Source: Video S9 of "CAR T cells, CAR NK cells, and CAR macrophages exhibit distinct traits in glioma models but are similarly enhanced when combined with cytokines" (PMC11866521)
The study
The authors compare mouse and human T cells, natural killer cells and macrophages carrying the same chimeric antigen receptor (CAR, based on NKG2D) against glioblastoma, in culture and in mice.

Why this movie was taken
It is one of a set of live co-cultures with mouse bone marrow-derived macrophages. GL-261 mouse glioma cells express tdTomato (red). Macrophages were electroporated with ZsGreen mRNA (green) plus mRNA for CARΔ(CD3ζ), a control receptor that has the NKG2D tumour-binding domain but lacks the intracellular CD3ζ signalling domain. Both cell types were seeded together in a 96-well plate, about two macrophages per tumour cell (10,000 tumour cells per well). Companion movies show macrophages without receptor mRNA, macrophages with the full CAR, and tumour cells alone. Single panel, MuviCyte live-cell microscope, one picture every 10 min; the printed clock runs from 00:20 h to 34:20 h. Scale bar 100 µm.

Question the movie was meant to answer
What happens to the area covered by glioma cells over time when they share the well with macrophages carrying the receptor without CD3ζ?

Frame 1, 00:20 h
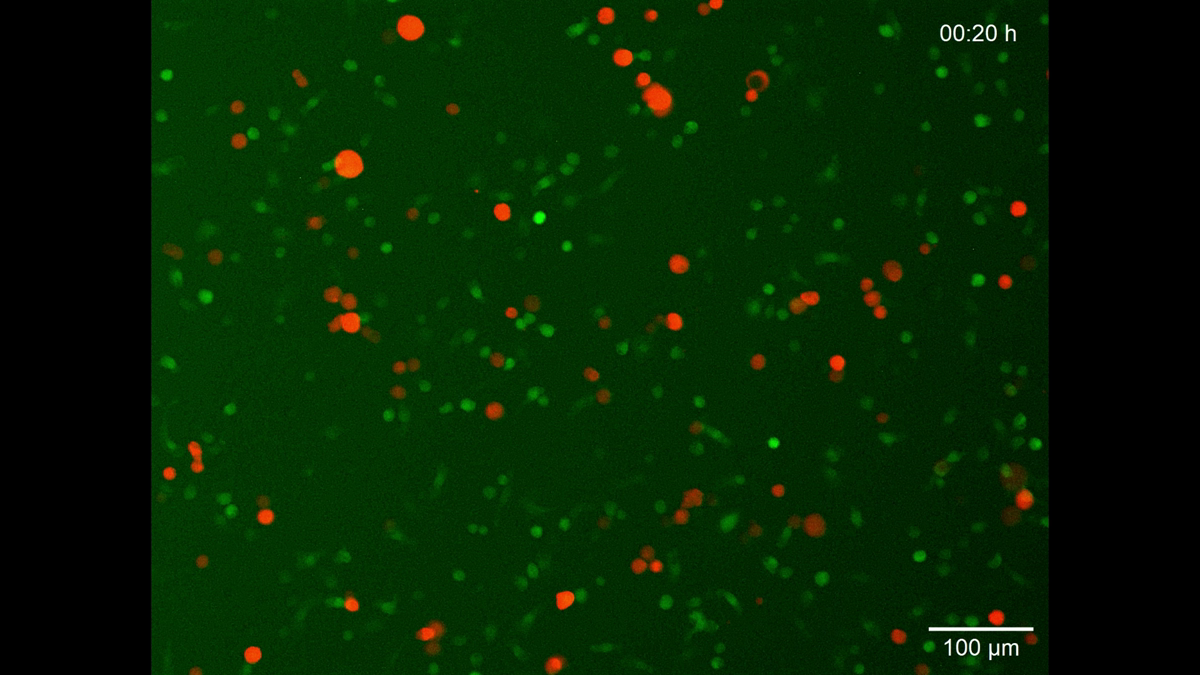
The system pairs GL-261 glioma cells, reported by tdTomato, with bone marrow-derived macrophages, reported by ZsGreen translated from electroporated mRNA. Glioma cells normally attach, spread, migrate and divide, while macrophages crawl, probe neighbours and engulf targets when activating receptors outweigh "don't eat me" signals such as CD47. NKG2D recognises stress ligands, including RAE-1 family proteins reported on GL-261. In a full CAR, that binding is coupled to CD3ζ, whose ITAMs can recruit Syk in macrophages to drive engulfment and activation. CARΔ keeps the binding domain without CD3ζ, so the experiment asks whether tumour recognition and the macrophages' own activity can limit glioma growth without that signal.

The culture has just been seeded. Most glioma cells are still round, roughly 10–25 µm across, and sit singly or in small clusters, so they cover little of the well. Their uneven tdTomato probably reflects differences in expression and focal height. The smaller, more numerous macrophages are mostly round too, but some are already elongated, suggesting that they have begun to adhere. Some touch glioma cells, which at this density may be chance, and no clear engulfment is visible. Early gains in glioma area could therefore come from spreading as well as division.

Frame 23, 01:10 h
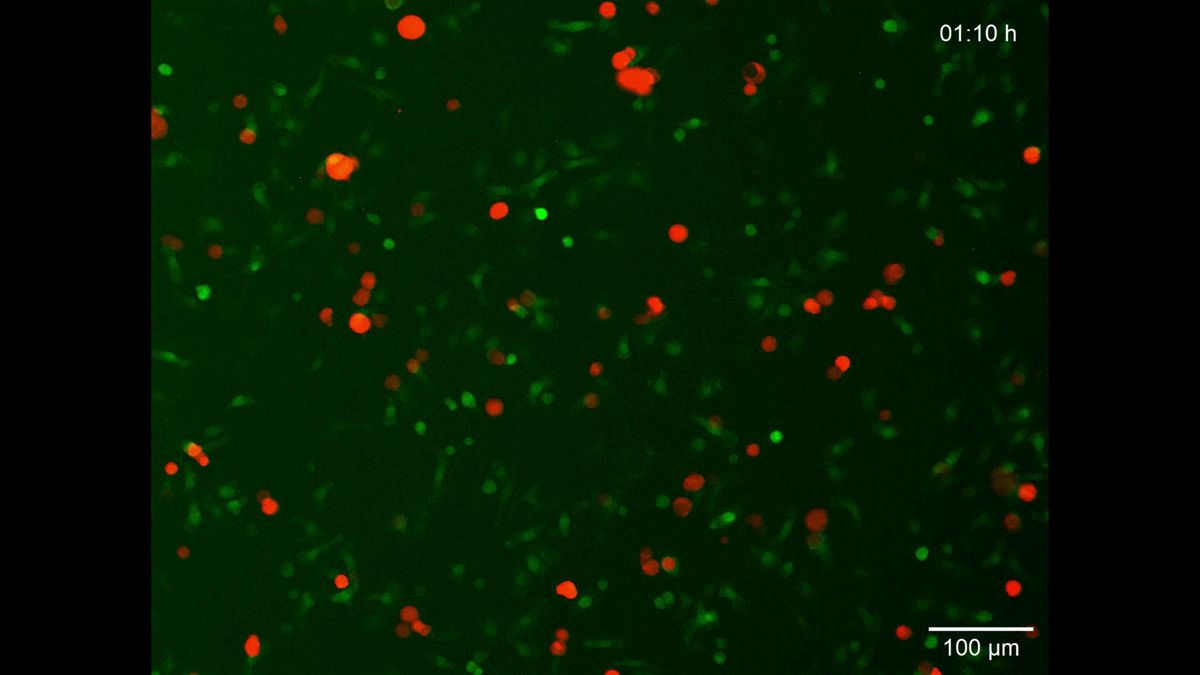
The macrophages are attaching and spreading well ahead of the glioma cells. Many that were round now have elongated or branched bodies, a change that builds steadily over these 50 minutes. This is probably integrin adhesion coupled to actin-driven protrusion, the ordinary behaviour of bone marrow-derived macrophages on plastic, and it needs no CAR signal. Their ZsGreen looks fainter as they flatten, but the background has dimmed too, so this does not show loss of the reporter.

The glioma cells remain mostly round. Several have shifted by tens of micrometres without elongating while nearby macrophages stayed put, so they are probably still loosely attached and being carried by fluid or nudged by neighbours, rather than crawling. Some macrophages now press against or overlap glioma cells, which could be probing, NKG2D-mediated binding or simple stacking in depth. At lower centre, however, ZsGreen already forms a thin rim around one round glioma cell from about 00:40 h, as an advancing phagocytic cup would, although closure cannot be judged yet. Tumour coverage has barely changed, so its expansion through spreading has yet to begin.

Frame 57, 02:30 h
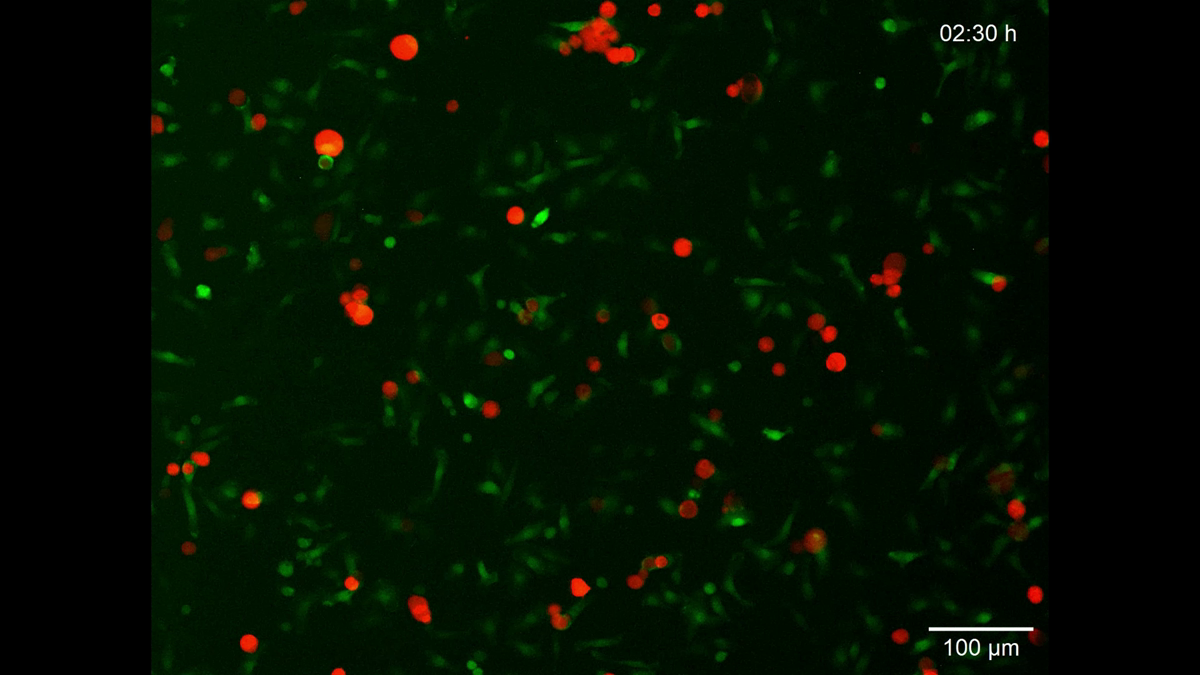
The macrophages are now firmly spread and beginning to engulf glioma cells, while most glioma cells stay round and their coverage has barely grown. At lower centre, the macrophage that rims one round glioma cell extends its ZsGreen around a dimmer neighbour between 01:40 and 02:30 h. At upper left, a round ZsGreen cell shifts around a large glioma body; it looks like a ring because it holds a dim tdTomato core, seen whenever the two separate, so it has probably swallowed a small glioma cell or fragment. The large body beside it keeps its tdTomato, so that contact is attachment only. CARΔ could help hold targets, but without CD3ζ the uptake itself probably runs through native phagocytic receptors.

A bright macrophage in the upper centre stays round until about 01:50 h, then elongates beside a glioma cell as the gap between them narrows. Near the right edge, another lengthens until it overlaps its glioma neighbour. These contacts fit probing or NKG2D-ligand binding, but native adhesion or chance could produce them too.

Several glioma cells left of centre draw from a loose row into a tight clump, probably through drifting and cell–cell adhesion. Such clumping reduces exposed area without killing, so coverage alone cannot yet report tumour loss.

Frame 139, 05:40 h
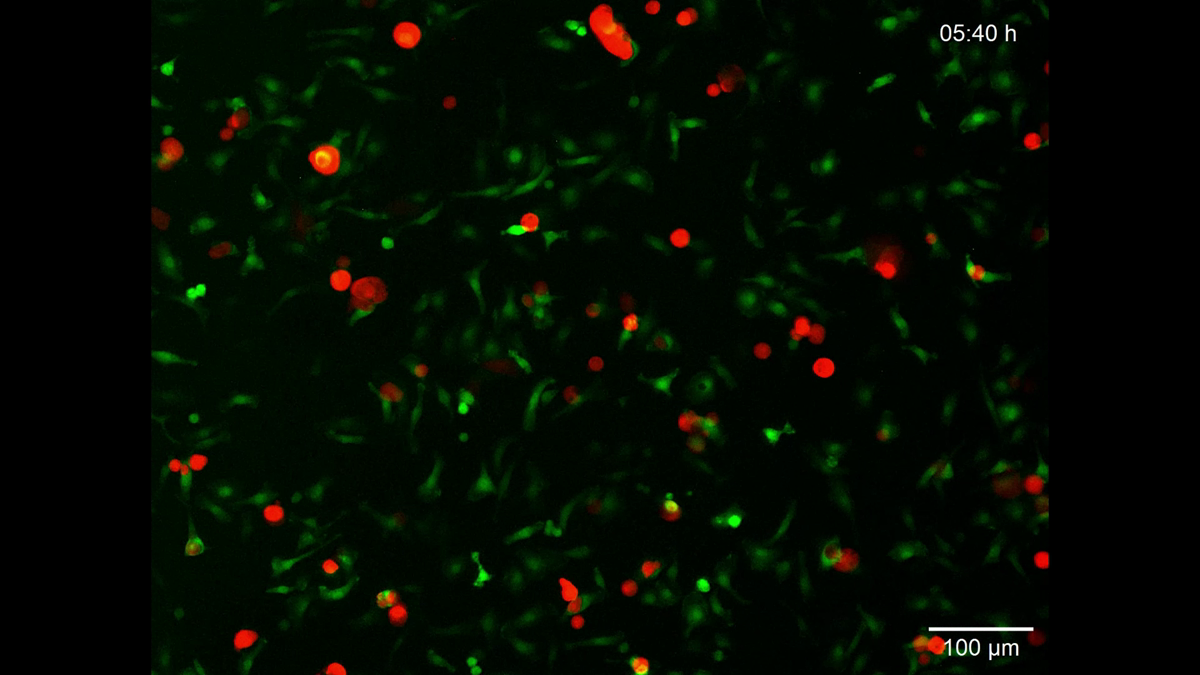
The macrophages now engulf glioma cells outright, yet most glioma cells remain round and coverage is unchanged. At lower left, a macrophage extends a process onto an isolated, dim but spread glioma cell at 05:10 h, forms a cup on it at 05:20 h and encloses it by about 05:30 h; ZsGreen around the tdTomato body rises about fourfold by 05:40 h. The target was elongated and not blebbing beforehand, so this looks like uptake of a whole, probably living cell through native receptors. Nearby, another macrophage holds several tdTomato bodies within ZsGreen rims from about 04:10 h.

Left of centre, a glioma cell touching a bright macrophage blebs at 02:50 h, rounds up again by 03:30 h, then bursts into blebs at 04:40 h. It loses over a quarter of its tdTomato in those last ten minutes and most of it by 05:40 h, which fits death with leakage better than defocus. The macrophage gains little tdTomato, so uptake is not shown, and intrinsic apoptosis could explain the death as well as killing. Contact alone is not lethal: the upper-centre pair stays together for hours with the glioma cell intact.

Elsewhere, the glioma clusters at the top and left of centre compact, probably through cell–cell adhesion. The ring-like cell at upper left finally overlaps its large partner, more likely by rolling over it than by entering it.

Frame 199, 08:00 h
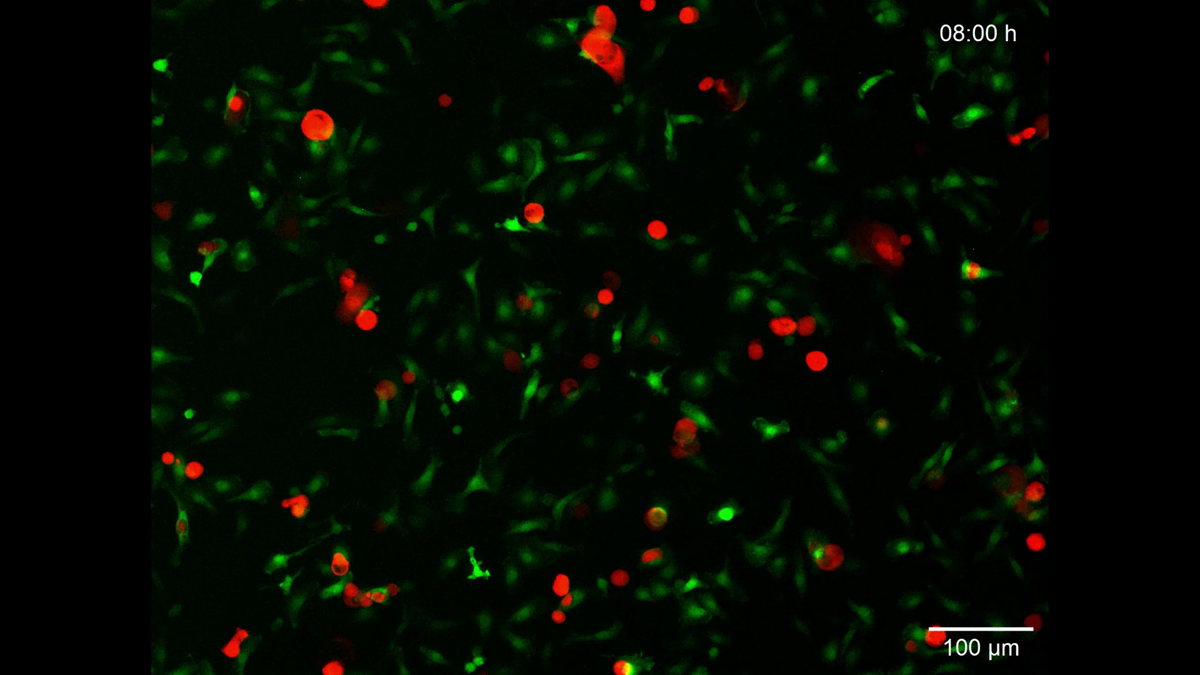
The glioma cells are beginning to leave their rounded state, though most remain round and total coverage has changed little. The top cluster develops a tapered end, and cells at the right edge and lower left become elongated or lobed. This probably reflects early protrusion, but blebbing could also explain the lobed forms, and no division is clear.

Macrophages are now carrying and digesting what they took up. The lower-left macrophage elongates and shifts with its tdTomato core inside its ZsGreen, and the core shrinks by about a quarter, as expected in a maturing phagosome. The lower-centre macrophage flattens around its own large tdTomato body. At upper left, another ZsGreen rim surrounds a tdTomato body, though this could still be overlap. All of this proceeds without CD3ζ, so native phagocytic receptors are the likely route.

Contact still does not reliably kill. The upper-centre glioma cell shows a dark, vacuole-like spot for about an hour, yet stays bright beside its ruffled macrophage. The large upper-left glioma cell also survives as the ring-like ZsGreen signal leaves its face. Near the lower left, another clump opens into a chain of small bodies, one of them enclosed by ZsGreen.

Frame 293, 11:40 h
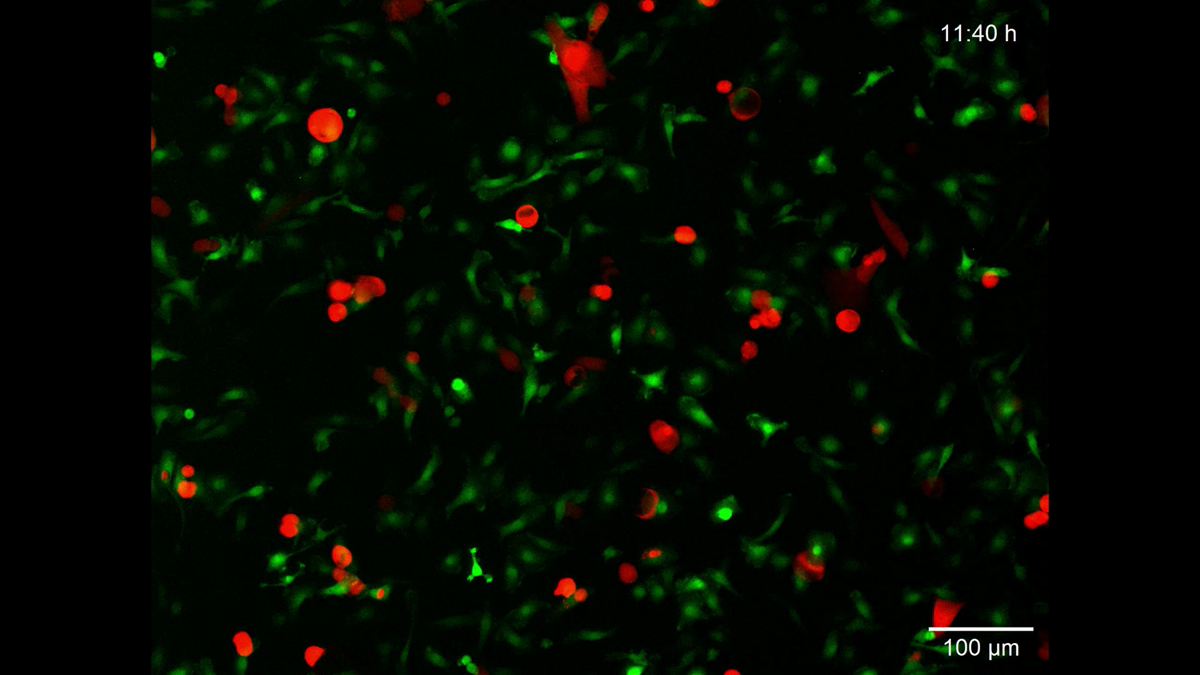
The glioma cells are now spreading, but only a minority have done so, so tumour coverage rises just locally. The top cluster flattens and extends several long processes. To the right, a diffuse cluster gives rise to a spindle-shaped cell between about 10:20 and 11:40 h, and dim round cells near the centre also elongate. This is probably integrin-based adhesion and actin protrusion; division is not clear, so the gain need not mean more cells.

Beside its macrophage, the upper-centre glioma cell develops a much larger dark cavity but keeps a bright tdTomato rim. The cavity could be a swollen vacuole or a deep surface indentation, signs of stress rather than proof of killing. Other glioma cells also look ring- or crescent-shaped.

The lower-left macrophage migrates nearly 50 µm by 10:20 h with its shrinking tdTomato core inside, which settles that the glioma cell is internal. The lower-centre macrophage's cargo loses about a quarter of its tdTomato and starts to break up from about 11:00 h, as phagosomal digestion would produce. The upper-left ZsGreen rim, however, is lost and the glioma material remains, so my earlier reading of enclosure there probably reflected temporary contact or overlap.

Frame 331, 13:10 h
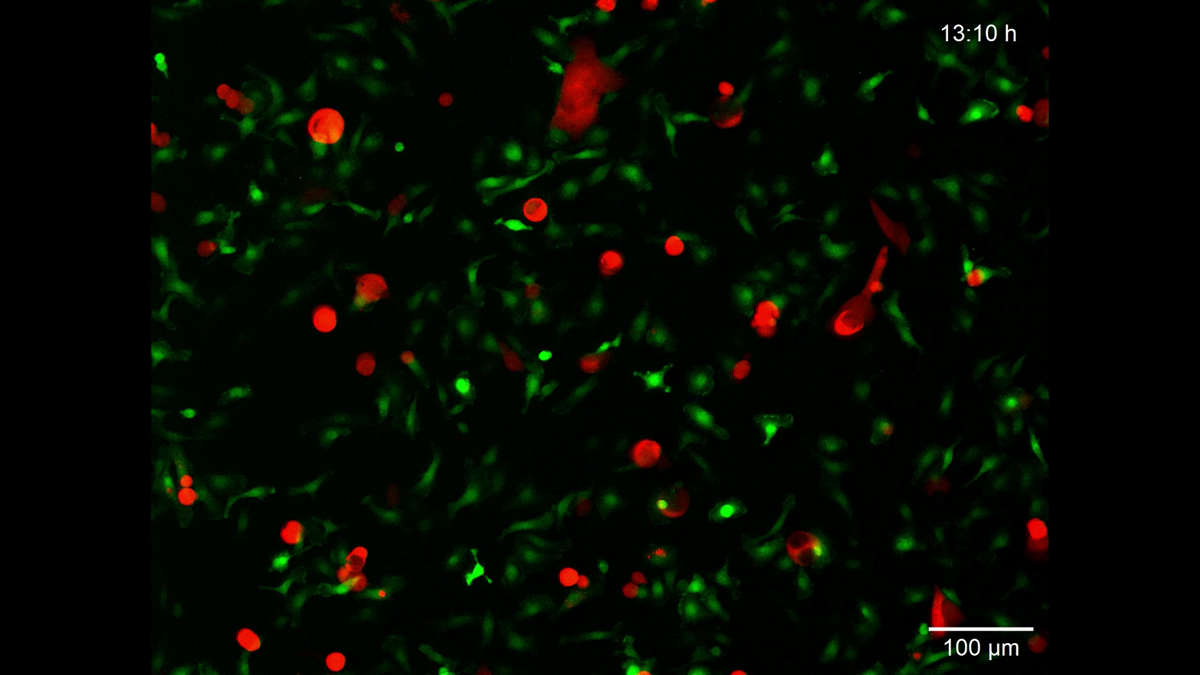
The glioma cells remain divided between a few that spread and a majority that stay round and change shape reversibly, so total coverage rises little. The top cluster loses its long processes by about 12:20 h, then flattens into a broad body, probably through wide lamellar protrusion. To the right, a round glioma cell and its flat neighbour become one teardrop-shaped outline between 12:50 and 13:10 h; overlap is more likely than fusion.

Left of centre, dim lobes gather into a single round body, favouring reversible blebbing or compaction over fragmentation. The upper-centre glioma cell's cavity largely closes beside its macrophage, weakening the case for lethal damage. Lower centre, one round cell becomes two similar smaller bodies after 11:40 h, and both persist: possible division, though fragmentation or unstacking also fits.

Nearby, the lower-centre macrophage is digesting the glioma material it has held since about 02:30 h: its tdTomato splits into granules and has more than halved since 05:40 h, probably as phagosomes fragment and fuse with lysosomes. Elsewhere, a small ZsGreen body settles into a crescent-shaped glioma cell, so overlap does not always mean macrophage uptake.

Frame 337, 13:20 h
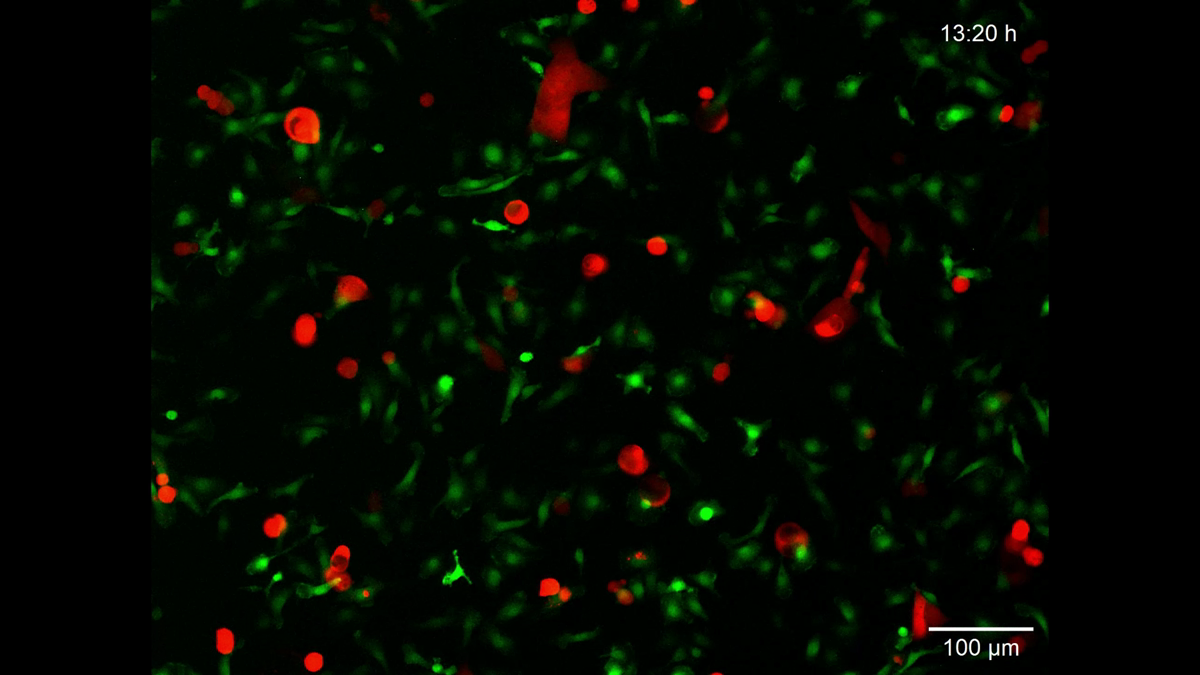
Little changes in tumour coverage over these ten minutes. Nearly all cells shift together, adherent macrophages included, so this is field movement rather than migration; the second tdTomato body now seen at the lower right edge was probably just brought into view, not born by division.

Beyond that shift, the macrophages keep remodelling, two near the centre lengthening into thin bodies, while their grip on glioma cells stays loose. At right, a round glioma cell now sits more clearly beside its macrophage, and right of centre a clump rearranges against a ZsGreen patch without visible uptake. The large upper-left glioma cell shows a wider dark cavity, whereas the lower-right one looks fuller; with brightness retained in both, reversible swelling, indentation or rotation is likelier than killing.

The teardrop-shaped body now resolves into a flat, dimmer cell with a bright round body at its base, which strengthens overlap over fusion.

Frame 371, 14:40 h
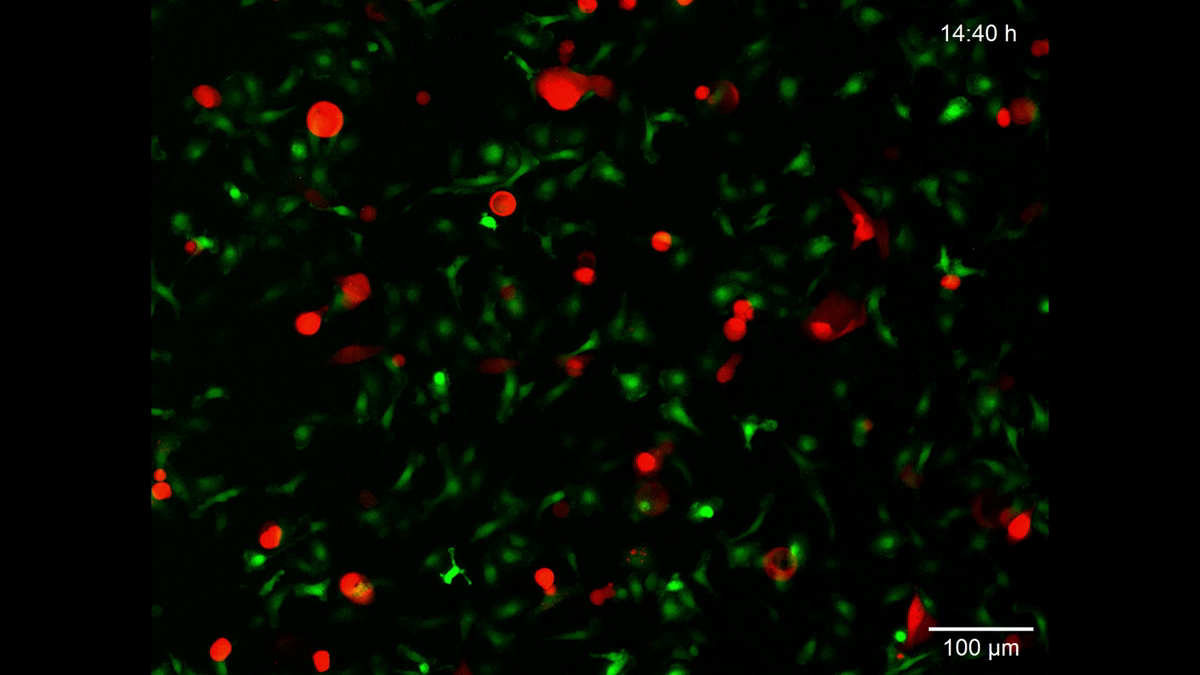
The glioma cells keep remaking their shape and attachments rather than gaining ground. The broad top body narrows by 13:50 h, then pulls in to a bright dome by 14:20 h, so its loss of area is probably actomyosin contraction with weakened adhesion. Mitotic rounding is possible, but no daughters appear. Left of centre, a dim round cell stretches into a spindle, while at right a spindle cell shifts tens of micrometres toward its upper neighbour, probably by releasing its lower attachment.

Near that new spindle, one body becomes two similar spheres at 13:30 h, but they draw together again by 13:50 h and soon look like one. Unstacking or blebbing can therefore mimic division, which weakens such calls.

Macrophage contact still causes no clear killing. Right of centre, the clump loses its ZsGreen overlap and ends as two intact bodies; the upper-centre macrophage rounds up beside a surviving partner. The large upper-left cell's cavity has closed, whereas the lower-right one reopens.

